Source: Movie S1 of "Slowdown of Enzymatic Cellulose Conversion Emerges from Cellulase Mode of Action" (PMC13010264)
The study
The authors use time-lapse atomic force microscopy (AFM) in liquid, plus biochemical assays, to ask why enzymatic conversion of cellulose slows with time. They compare free cellulases of the fungus Trichoderma reesei with the cellulosome, a multi-enzyme complex of Clostridium thermocellum.

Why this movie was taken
It follows part of one "elementary unit" (a crystalline nanodomain) of a bacterial cellulose fibre, made by Komagataeibacter xylinus and lying on graphite in buffer, with the fungal cellulases. There are no cells and no fluorescent markers. It is a single panel of what appears to be AFM height: false colour runs from black/dark blue (low) to orange and white (high), with a 20 nm range. Scale bar 200 nm. The printed clock, read as h:min:s, runs from 00:00:00 to 01:35:12 over 25 frames, about 4 min apart on average. Exact enzyme dose, temperature and moment of enzyme addition are not stated for this movie.

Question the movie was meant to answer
Does the shape or height of the fibre change over time with cellulases present, and if so where and how?

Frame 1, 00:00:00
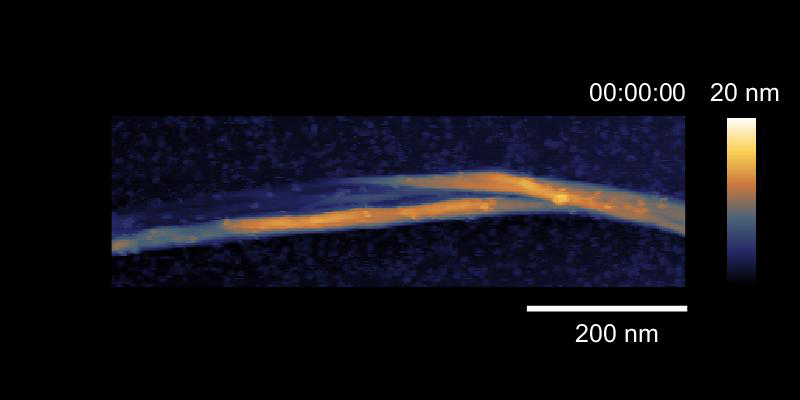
The substrate is crystalline cellulose: parallel β-1,4-glucan chains that *K. xylinus* extrudes and that pack through hydrogen bonding and stacking into long nanodomains. In other work, *T. reesei* breaks these down with a mixture of enzymes. Endoglucanases cut chains at accessible, less ordered sites, while cellobiohydrolases thread a chain end into a tunnel and move along it, releasing cellobiose. Because hydrolysis happens at the surface, only exposed chains can be attacked, and the movie asks whether the fibre thins, narrows, splits or breaks as they are removed.

At clock zero the fibre is continuous across the field, with no gap. It consists of two strands that lie apart over much of its length and join into one broader bundle. Their ridges stand roughly 9–12 nm above the graphite, with one spot of perhaps 14 nm where they meet; overlap or an adsorbed particle could add height there. One strand thins to a few nanometres away from the junction, and the other steps down near its far end. Fewer chain layers could explain this, or a twist to a flatter face (in other work such fibres twist once or twice per micrometre, PMC8576811), so low regions are not evidence of digestion yet. Small bumps on the fibre and graphite could be adsorbed cellulases, but height alone cannot identify them or show that they are active.

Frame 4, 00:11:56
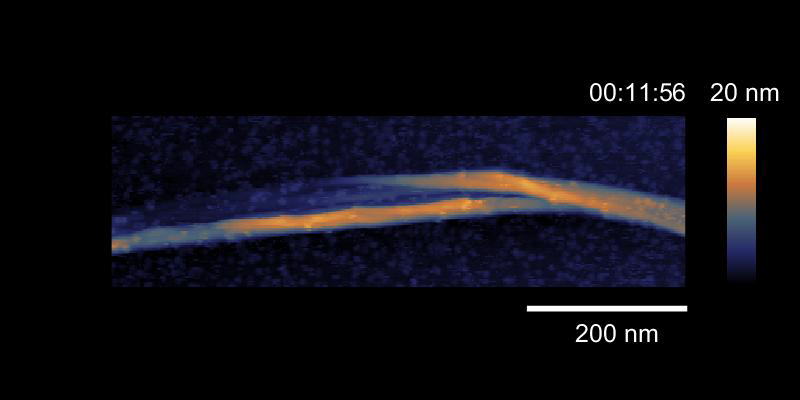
The fibre's crystalline core withstands the first 12 minutes: both strands stay continuous, and their main ridges keep nearly the same outline and height. The earliest steady loss is at the upper strand's tapering end, whose slope draws back by 10–20 nm over the four scans. Cellulases may strip chains first where layers already end. The low cellulose between the strands loses only about half a nanometre, too little to separate digestion from slight rearrangement.

The small bumps change faster, appearing on one strand or the other and rarely staying put between scans about 4 min apart. They are probably cellulases or other adsorbates binding, moving or detaching, but scans this sparse cannot show processive travel. A cluster now sits at the junction-side step in the lower strand, yet that step has not clearly retreated.

The junction's highest spot sinks by about 2 nm by 03:56 while the ridge beneath survives, so it was probably an adsorbed particle or loose material rather than overlapping cellulose.

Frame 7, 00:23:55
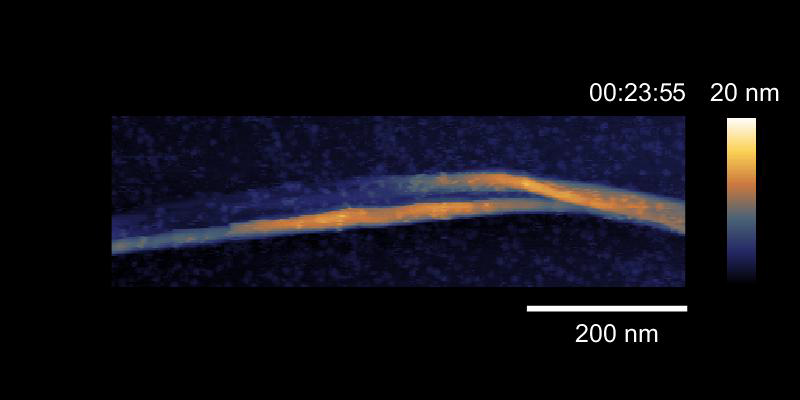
Parts of the fibre are now losing cellulose while most of the thick ridges persist, so attack appears to concentrate on ends and exposed flanks. The upper strand's tapering ridge largely holds through 19:56, then by 23:55 loses 1–1.5 nm over roughly 50 nm, leaving a lower, grainy surface beside the remaining ridge. Cellobiohydrolases have probably peeled away chains there, with the grains being bound enzymes or leftover fragments. Because the drop appears in a single scan, detachment or tip damage remains possible unless it persists.

The lower strand's thin arm narrows more steadily, by about 4–8 nm, on the side facing the other strand, while its opposite edge stays put. One-sided loss fits stripping of an accessible crystal face better than a shift of the whole strand. Its step sharpens and perhaps retreats 10–15 nm. Where the strands meet, the upper strand also withdraws some 5–10 nm from its neighbour, so the gap between them begins to lengthen toward the bundle. Bumps still come and go, so they cannot be tied to these losses.

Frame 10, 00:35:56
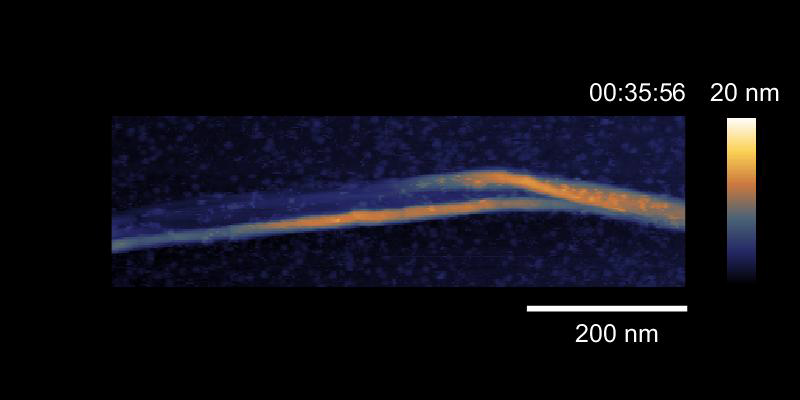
Cellulases appear to be stripping the lower strand from the side and from above. Its thick ridge loses roughly 3–5 nm of width, mainly along the flank facing the other strand, and about 1 nm of height, mostly between 27:56 and 31:54, while its outer edge changes little. The joined bundle keeps its height and the upper strand narrows far less, so a sharper tip or a changed height response is unlikely to explain this. Probably cellobiohydrolases remove chains mainly from one accessible crystal face, leaving the layers beneath intact; in other work dispersed *T. reesei* cellulases also thin fibres laterally (PMC8576811). The small steps along that flank could be fronts where chains end, but they do not visibly travel.

Both ridges also shorten. The upper strand's low region persists and its tall part withdraws perhaps 30 nm toward the junction, making lasting cellulose loss more likely than the transient artefact I had considered. The lower strand's abrupt step becomes a slope as its tall part retreats some 20–30 nm, consistent with layers eroding to different extents. A layer a few nanometres high survives along the upper strand, and neither strand breaks.

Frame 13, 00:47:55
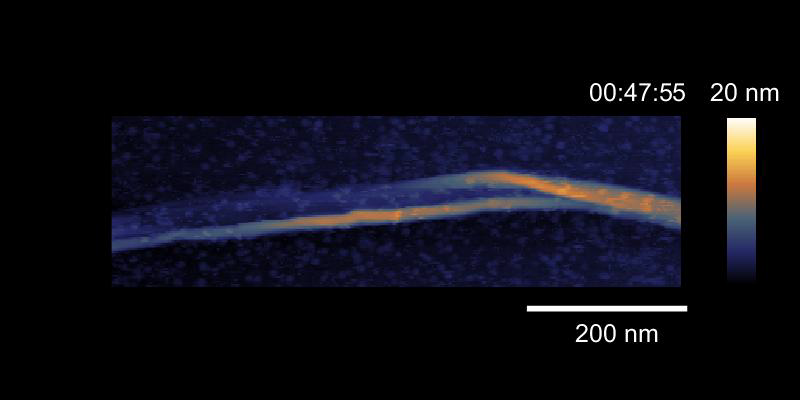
Cellulases are now lowering the lower strand's ridge from both ends as well as its flank, so my picture of mainly sideways loss was incomplete. Its tall section draws back some 35–50 nm from the free arm. Toward the junction, the ridge weakens gradually and by 47:55 stands 1–2 nm lower than at 35:56, leaving a slightly taller block some 110–140 nm long between the two eroded ends. Chains in *T. reesei* digests can be removed by Cel7A from reducing ends and Cel6A from non-reducing ends, so erosion from opposite ends is plausible, but height cannot identify the enzyme. The small bump that sharpens the block's junction-side edge, seen in one scan, may be bound protein. The free arm also gives way: its outermost 60 nm or so loses 1–1.5 nm between 43:56 and 47:55.

The upper strand's grainy, tapering end clears by 43:56 to a smoother, lower layer ending at a step, which then barely moves. This fits removal of loose chains or enzymes, followed by a slower stretch. The joined bundle keeps its crest height, although the upper strand loses a little more from the flank facing the seam.

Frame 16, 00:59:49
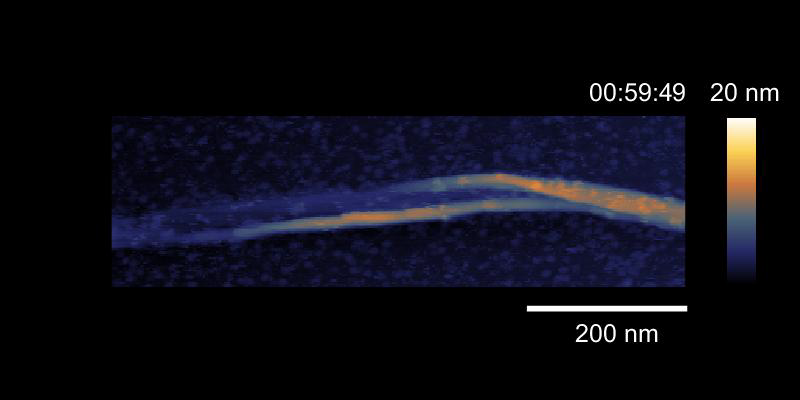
The lower strand abruptly loses the ridge of its thin free arm. The arm still stands about 4–5.5 nm above the graphite at 51:50, lowest along the outer stretch that had dropped earlier, with a small step near its base. By 55:49 roughly 150 nm of it, out to the field edge, has dropped to a grainy layer 2–3 nm high, and at 59:49 the strand still ends near that step. Persistence argues against a scanning artefact. Cellulases had narrowed and lowered this arm earlier, so they probably left few chains, which many enzymes could strip within minutes; a weakened piece could also have detached. The grains may be bound enzymes or fragments.

Elsewhere erosion is slower. The lower strand's tallest block draws back perhaps 30 nm from the arm, and the stretch toward the junction becomes slightly lower, supporting attack from both ends. The upper strand's crest near the bend becomes patchier and about 1 nm lower, and its outer flank there begins to recede by perhaps 2 nm, so its slow phase was temporary. The joined bundle keeps its outline while its surface bumps change.

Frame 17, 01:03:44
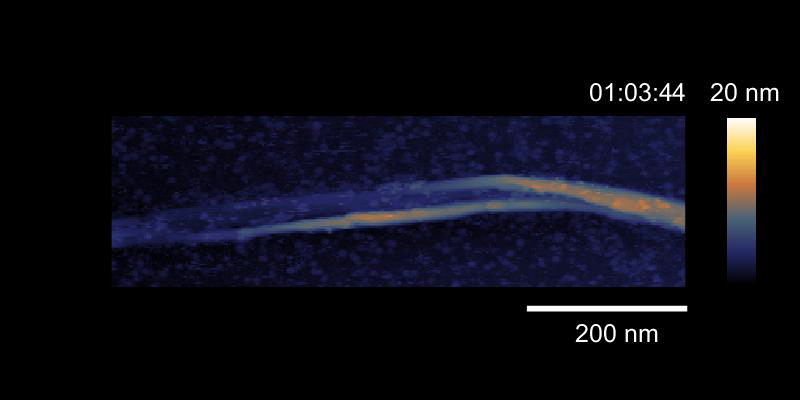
Cellulases are now eroding the upper strand from both flanks, on different sides of its bend. Toward its tapering end, the outer flank and crest recede by 2–5 nm over some 60–80 nm. Where the strands converge, the strand instead loses some 5–8 nm from the flank facing the lower one, lengthening the seam toward the bundle. The bundle's edges and the lower strand's outer edge stay put, making drift or a sharper tip an unlikely cause. Enzymes may be entering the junction from the gap, which had already been lengthening slowly.

The grainy, patchy crest also drops by 1–1.7 nm along roughly 170 nm around the bend, leaving a smoother surface about 4–8 nm above the graphite. Loose chains, bound enzymes or both have probably gone, much as when its tip cleared earlier.

The lower strand reads about half a nanometre to a nanometre lower along its whole length, which makes its tallest block look shorter; such a uniform change could be measurement, so I do not count it as shortening. Neither strand breaks.

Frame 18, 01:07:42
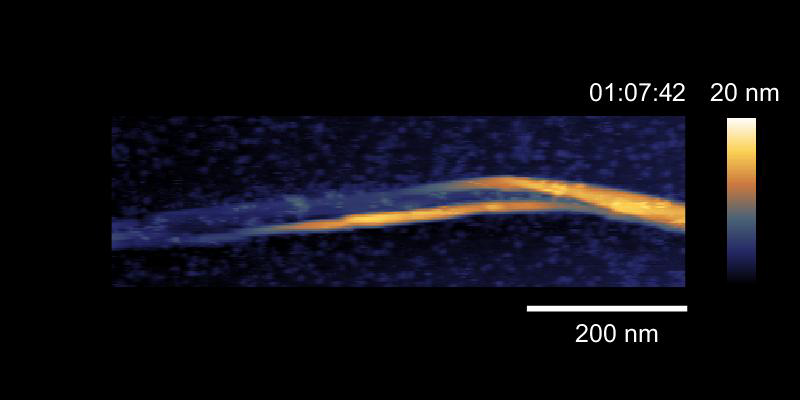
The cellulose did not grow: both strands and the joined bundle read about 3–5 nm taller in a single scan, yet their outer edges barely move. Cellulases only remove chains, and the rise is close to a common factor, about 1.6 times, for high and low parts of the fibre alike, so a changed tip-sample force or height calibration is more likely than swelling. Ridge heights are therefore not directly comparable with earlier scans, but proportions are. Measured against the bundle, the upper strand's crest near the bend stays at about 70% of its height, compared with nearly 90% at 59:49, which supports real loss there.

Erosion continues at the tapering ends, which lose height against this general rise. The upper strand's low shoulder, leading away from the bend, fades along roughly 40–60 nm, while the lower strand's abrupt end becomes a slope and draws back some 10–25 nm. Chains may be stripped there to different depths. A new grainy cluster on the upper strand's residual layer could be bound cellulase or loosened fragments. The seam stays visible, and the bundle stays continuous.

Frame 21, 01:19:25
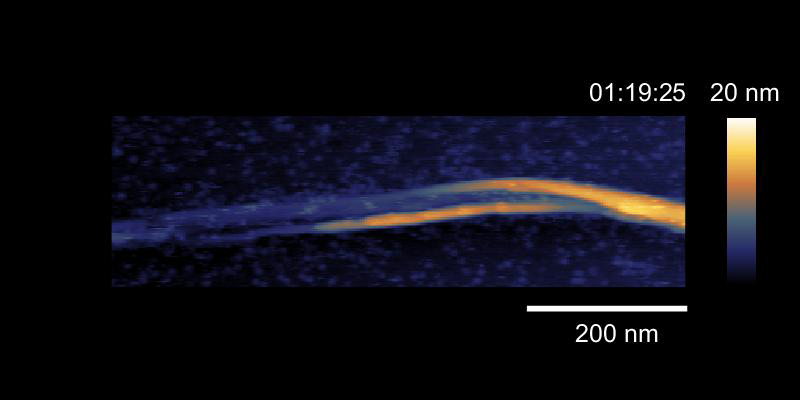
Cellulases keep eroding the lower strand from its exposed end, now in recognisable layers and faster than before. At equal heights its sloping end retreats 65–90 nm toward the junction in 12 minutes, with the largest part by 01:11:24, while the tallest edge behind it draws back more slowly. *T. reesei* Cel7A moves at about 3 nm per second during a run but spends most of its bound time static (PMC8390518). This front, averaging near 0.1 nm per second, therefore probably reflects many chains being removed in turn, with enzymes pausing or blocked, rather than one enzyme's run. A bump just beyond the edge at 01:15:25 is gone in the next scan; it may be bound enzyme or a last remnant. The thin layer left by the lost arm also wanes to a faint, narrow line.

The upper strand loses another 2–4 nm from its outer flank at the bend, and its crest nearer the junction sinks while its inner side narrows, so the low seam creeps a little further toward the bundle. The bundle keeps its height over these scans, so the lower ridges are real loss rather than a reversal of the 01:07:42 rise. The upper strand's thin layer persists.

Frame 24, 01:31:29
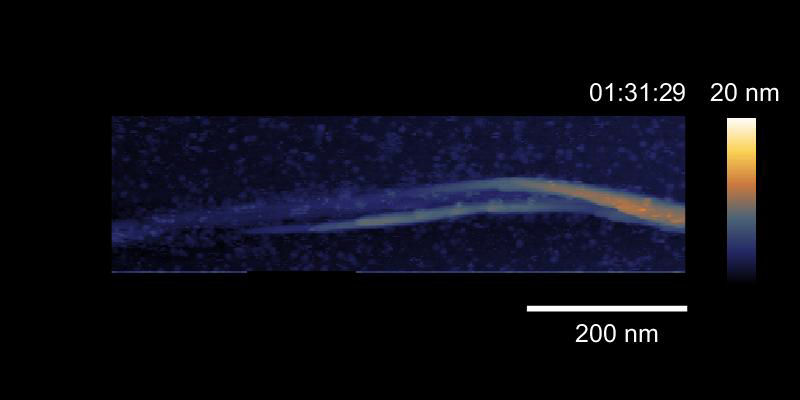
Digestion slows at the lower strand's exposed end. Its sloping edge, which had been retreating scan by scan, stays almost put for 12 minutes, so cellulases there may be blocked or short of accessible chain ends. The thin remnant of the lost arm does disappear: between 01:23:24 and 01:27:24 some 80–100 nm of it falls to the level of the graphite, so the lower strand now ends in the field and its arm has been removed to the base. The upper strand's thin layer beside it remains. A bump on the far residual layer in that scan is gone in the next, as expected of loosely held protein or a fragment.

At the junction, the lower strand's tall part shortens slightly by 01:27:24. A low shelf then reaches perhaps 20 nm further along the bundle's inner side, supporting erosion from the seam, though only the latest scan shows this clearly.

The sudden 3–5 nm drop along both strands and the bundle at 01:31:29 is probably not digestion. High and low parts shrink by the same factor, with outlines preserved, and the bundle returns to the height it had before 01:07:42, so the measurement change made then has reversed.

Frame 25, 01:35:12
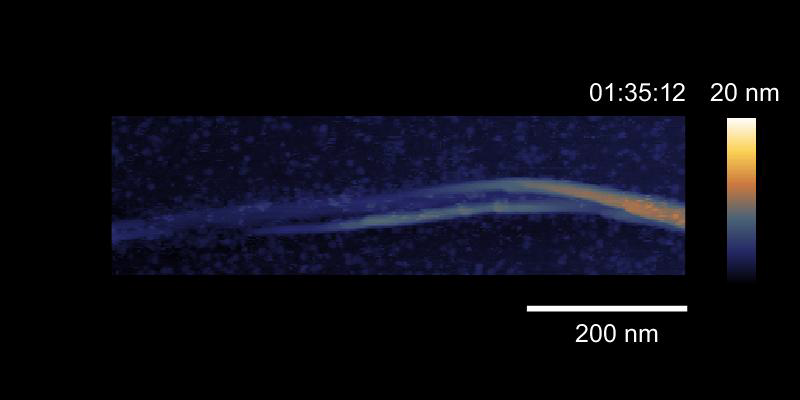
Cellulases resume stripping the lower strand's exposed end, so the slowdown I described was brief or confined to its tallest part. The intermediate shelf, which ended in a distinct step at 01:31:29, withdraws some 20–30 nm toward the junction and now fades gradually into the thin layer beneath, while the taller edge behind it moves back perhaps 10 nm at most. Enzymes are probably peeling chains from the upper layers sooner than from the basal one. With no later scan, the retreat lacks confirmation.

Heights stay at the level restored at 01:31:29, so these last two scans can also be compared with those before 01:07:42; differences of a few tenths of a nanometre along the bundle's crest are too small to count as loss.

After 95 minutes the joined bundle keeps its starting crest height, about 8–9 nm above the graphite. The separate ridges stand at little more than half theirs, 6–7 nm, and are narrower. The lower strand's free arm is gone down to the graphite along some 80–100 nm, while a 2 nm layer of the upper strand remains beside it. Cellulases have thus consumed the fibre mainly from ends and flanks, without a cut opening across the surviving strands. Those remnants probably offer fewer accessible chains, but this movie cannot measure catalytic rate per enzyme.

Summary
*T. reesei* cellulases digest the surface of crystalline cellulose. In other work, endoglucanases cut exposed chains and cellobiohydrolases strip them from their ends. Here two cellulose strands, about 9–12 nm high, run separately and join into a bundle.

For the first 12 minutes the thick ridges hold. By 23:55 the upper strand's tapering end is lower and the seam between the strands begins to lengthen. By 35:56 the lower strand has narrowed on its inner flank and lost about 1 nm of height, and both ridges shorten. The lower strand's thin arm, already narrowed and lowered, drops to a 2–3 nm layer between 51:50 and 55:49. From about then the upper strand recedes on its outer flank at the bend, and from 01:03:44 faster on its inner flank at the junction. The lower strand's exposed end retreats 65–90 nm between 01:07:42 and 01:19:25, stalls, and by 01:27:24 the last of its arm has vanished.

Cellulases probably strip layers from ends and accessible flanks. The bundle and a thin layer of the upper strand remain. The fibre-wide height changes at 01:07:42 and 01:31:29 scale everything by one factor and back, so they are probably measurement effects.

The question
Yes, the fibre changes in both shape and height. The separate ridges fall from 9–12 to 6–7 nm above the graphite. The lower strand loses about 14 nm of width from its inner flank, and the upper strand 11–16 nm from its outer flank at the bend. The lower arm disappears. The joined bundle keeps its crest height and loses roughly a fifth of its volume, against well over half for the whole imaged fibre. Because the bundle reads the same at the start, before 01:07:42 and after 01:31:29, the first and last scans can be compared.

The "how" is less certain. This movie has no enzyme-free control and does not resolve individual enzymes, so hydrolysis is the likely cause, but tip damage or detachment could contribute. Volume falls more slowly after about an hour, but by how much depends on a single scan, and one fibre cannot show why.

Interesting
1. The lower strand is eaten from its inner flank only. The upper strand is eaten from its outer flank at the bend but from its inner flank nearer the junction. A vulnerable crystal face that turns with the strand's twist could explain this, which is a guess. I am fairly confident of the pattern, since the bundle's edge and the lower strand's outer edge stay put, unlike with a changed tip. Imaging fibres of known crystal orientation and twist would test it.

2. A layer about 2 nm high outlasts the chains above it along the upper strand, and another movie of the study, at elevated temperature, also leaves a thin layer. It is not indestructible, since the layer under the lower strand's arm vanishes about half an hour after the arm drops. Contact with graphite may shield it, or bound enzymes may coat it. Other substrates, washing or labelled enzyme would separate these.

3. The thin arm goes in stages: it narrows, its outermost 60 nm drops by 47:55, the rest follows by 55:49, and the base goes by 01:27:24. Too few chains may remain to hold it together, so stripping accelerates or a piece detaches. The loss is clear, the mechanism a guess. Faster scans, with catalytically inactive enzyme as a control, would test this.

